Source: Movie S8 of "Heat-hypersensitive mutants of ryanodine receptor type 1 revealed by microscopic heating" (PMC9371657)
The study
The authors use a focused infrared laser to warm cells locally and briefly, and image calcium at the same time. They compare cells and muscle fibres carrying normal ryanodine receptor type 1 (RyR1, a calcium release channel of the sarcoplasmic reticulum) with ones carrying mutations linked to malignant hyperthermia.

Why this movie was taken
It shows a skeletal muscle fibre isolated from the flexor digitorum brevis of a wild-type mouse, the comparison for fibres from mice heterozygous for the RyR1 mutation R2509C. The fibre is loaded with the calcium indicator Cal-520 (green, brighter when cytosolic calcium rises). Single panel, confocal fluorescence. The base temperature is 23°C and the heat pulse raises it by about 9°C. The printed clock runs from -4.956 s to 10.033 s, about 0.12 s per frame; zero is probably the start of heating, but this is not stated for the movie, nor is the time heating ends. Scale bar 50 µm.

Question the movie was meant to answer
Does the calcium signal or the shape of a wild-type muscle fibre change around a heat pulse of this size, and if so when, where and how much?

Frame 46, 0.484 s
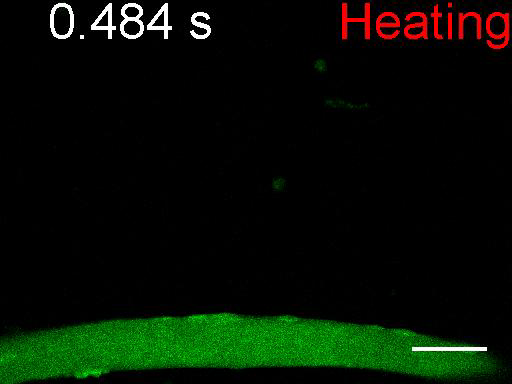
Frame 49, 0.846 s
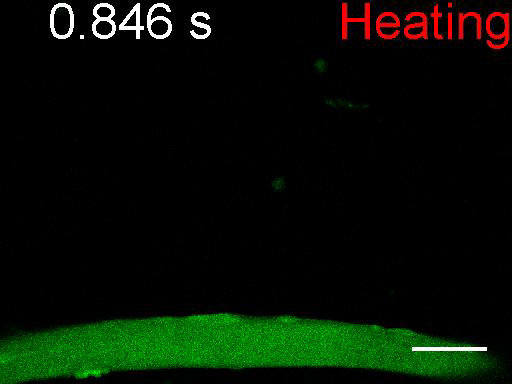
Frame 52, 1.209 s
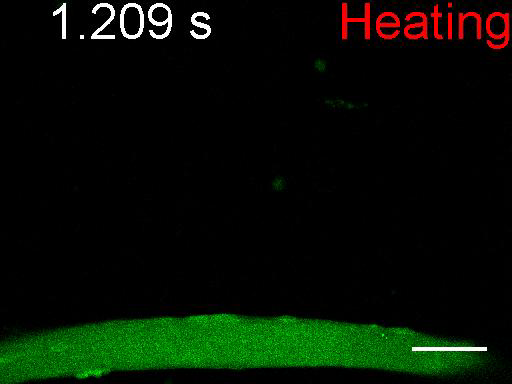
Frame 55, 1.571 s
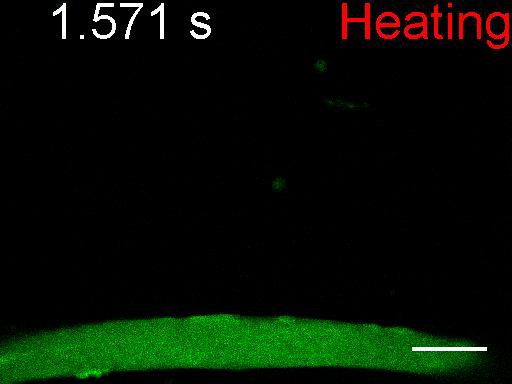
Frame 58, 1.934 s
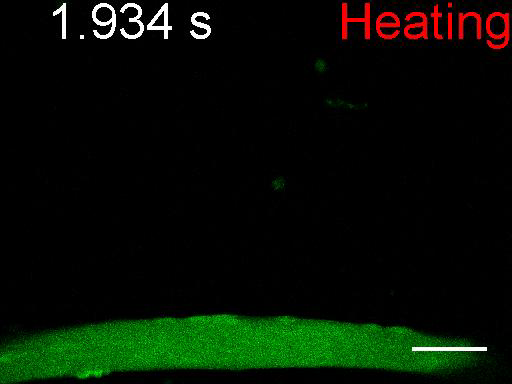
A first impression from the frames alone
A normal fibre makes a slow, reversible contracture of about 3% in the warm without a visible calcium rise. Frames: the marginal patches draw nearly 6 µm closer and the sarcomere repeat narrows from about 2.01 to 1.95 µm, while Cal-520 stays about 10-11% below rest with no flash or wave. Debris on the dish stays put, so the stage did not move. Established: fast skeletal thin filaments can slide without calcium above about 30°C in vitro. Inference: a pulse to about 32°C, below a mouse's core temperature, is enough to partly activate the filaments of an intact fibre. If so, shortening alone cannot be read as RyR1 release in the mutant comparison, and near-body warmth would by itself give resting muscle some tone. A small leak acting on warm, more calcium-sensitive filaments remains possible.

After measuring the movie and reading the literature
Normal muscle fibre shortens slightly when warmed
One normal mouse muscle fibre warmed from 23 to about 32 °C slowly and reversibly shortened by about 3% while its calcium dye only dimmed, which fits known heat contracture of muscle but does not show that calcium played no part.

What is missing comes first. There is one wild-type fibre at 9 °C, no replicate, and no myosin inhibitor, calcium-release blocker or calcium clamp. The cause is therefore untested.

The shortening itself is real (1 of 1 fibre). Two marginal patches 201 µm apart converge by 2.6-3% during heating and separate again. Independently, the striation period falls from 2.007 µm, stable over three pre-heat blocks, to 1.949 µm, in 4 of 4 boxes, and returns to 2.00 µm. Debris on the dish stays within about 0.4 px, so stage movement or magnification cannot explain it. Width rises only 0.6%, less than constant volume predicts. Shortening has a time constant near 2.3 s and reverses with one near 0.5 s.

The dye signal inside the fibre dips to 0.89 of rest within about 0.5 s, with no flash or wave. The first reader's numbers are right, but they do not show that calcium was unchanged. Debris dims by 7-31% in the same pulse and recovers unevenly, so it cannot supply a correction. The fibre signal creeps up by 0.26±0.05% per second while the fibre shortens, which counts against calcium-free activation. The absence of an overshoot on recooling counts against a large hidden rise.

A wild-type fibre warmed by 3.5 °C shortens by only about 0.2% (0 of 1). The R2509C fibre at 9 °C shortens with a massive calcium rise (1 of 1), as ordinary contraction would.

The source paper half reports the finding. Methods name "contracture during heating" as a nuisance, and Fig. S9C shows this fibre with its tip retracted. The text says 9 °C slightly raises calcium in wild-type muscle and ties contraction to calcium, which supports the small-leak rival. Fig. S11, heated fibres in BTS, was read only as a legend.

Heat contracture is old knowledge: resting force rises steeply at 30-40 °C, and cardiomyocytes shorten on infrared heating without a calcium transient. The nearest paper opened, from 2023, shows fast thin filaments sliding at pCa 9 with T50 32.5 °C, although its myofibrils needed about 40 °C. Thermally sensitised filaments are the likeliest main contributor (0.6), with calcium's share unresolved; purely calcium-free activation is 0.2.

What remains new is one intact mouse fibre, below core temperature, with sarcomere length and calcium dye recorded together. As a caution, movement alone should not be read as RyR1 release. BTS, dantrolene and a temperature-corrected dye would decide.

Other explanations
1. Small heat-induced Ca release hidden under thermal dimming (about 0.3 as main cause). For: F creep of 0.26±0.05% per s runs alongside the slow shortening; Fig. S9D's mean wild-type trace dips, then rises through the pulse; the text says 9 °C raises wild-type [Ca]i slightly. Scaling sm06's 5.5% dip exponentially to 9 °C predicts about -14%, leaving up to about 4% hidden F; the debris allows more. Against: no post-heat overshoot; F in this fibre stays below rest. A temperature shift of the dye's affinity blurs both directions.
2. Passive thermal, osmotic or rubber-like elasticity (about 0.07). For: no myosin inhibitor here; resting tension rises slightly on warming. Against: shortening outlasts the dye dip by seconds, and linear scaling would give about 1% at 3.5 °C, where 0.2% is seen (different fibre).
3. Magnification change, drift or tilt (<0.03). Against: debris fixed, striations resolved in every box, opposite patches converge. In-plane bending and slight defocus of the right end do occur but cannot shorten the axial period by 2.9%.

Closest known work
Nearest opened: PMC10591409 (passages; JGP 2023, cites the source paper): 1,455 nm heating reversibly shortens rabbit psoas myofibrils at pCa 9; fast thin filaments slide with T50 32.5 °C. Same: stimulus, fast skeletal sarcomeres, reversibility. Differs: isolated myofibrils or filaments, calcium clamped, myofibril threshold about 40 °C. 
PMC7179743 (opened, passages): reviews heat contraction of resting muscle: Hill 1970, Ranatunga 1994 (intact and skinned fibres, 30-40 °C), Oyama 2012 (intact rat cardiomyocytes, no Ca transient), Marino 2017 (C2C12 myotubes, 2.4% at 41.5 °C). 
PMC5983754 (opened, passages): resting tension largely temperature-insensitive, heat contracture at high temperature. 
PMC1275873 (Ranatunga 1994) could not be opened. PMC9371657: source, opened.
Left as new: sarcomere length with a calcium dye in one intact adult mouse fibre at about 32 °C.

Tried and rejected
ROI at rows 355-375 showed F above rest; rejected, it crossed the fibre edge. First debris and patch windows were misplaced; replaced after locating spots automatically. Debris as an exact quench correction: rejected, spots disagree (7-31%) and do not return to the same level. sm07 sarcomere length: contrast too low. sm09 sarcomere length during heating: saturated, so only outline tracking, noisy. The red-label detector missed sm09's label, which sits at bottom left; two sm09 debris spots float, so they are no dish reference.

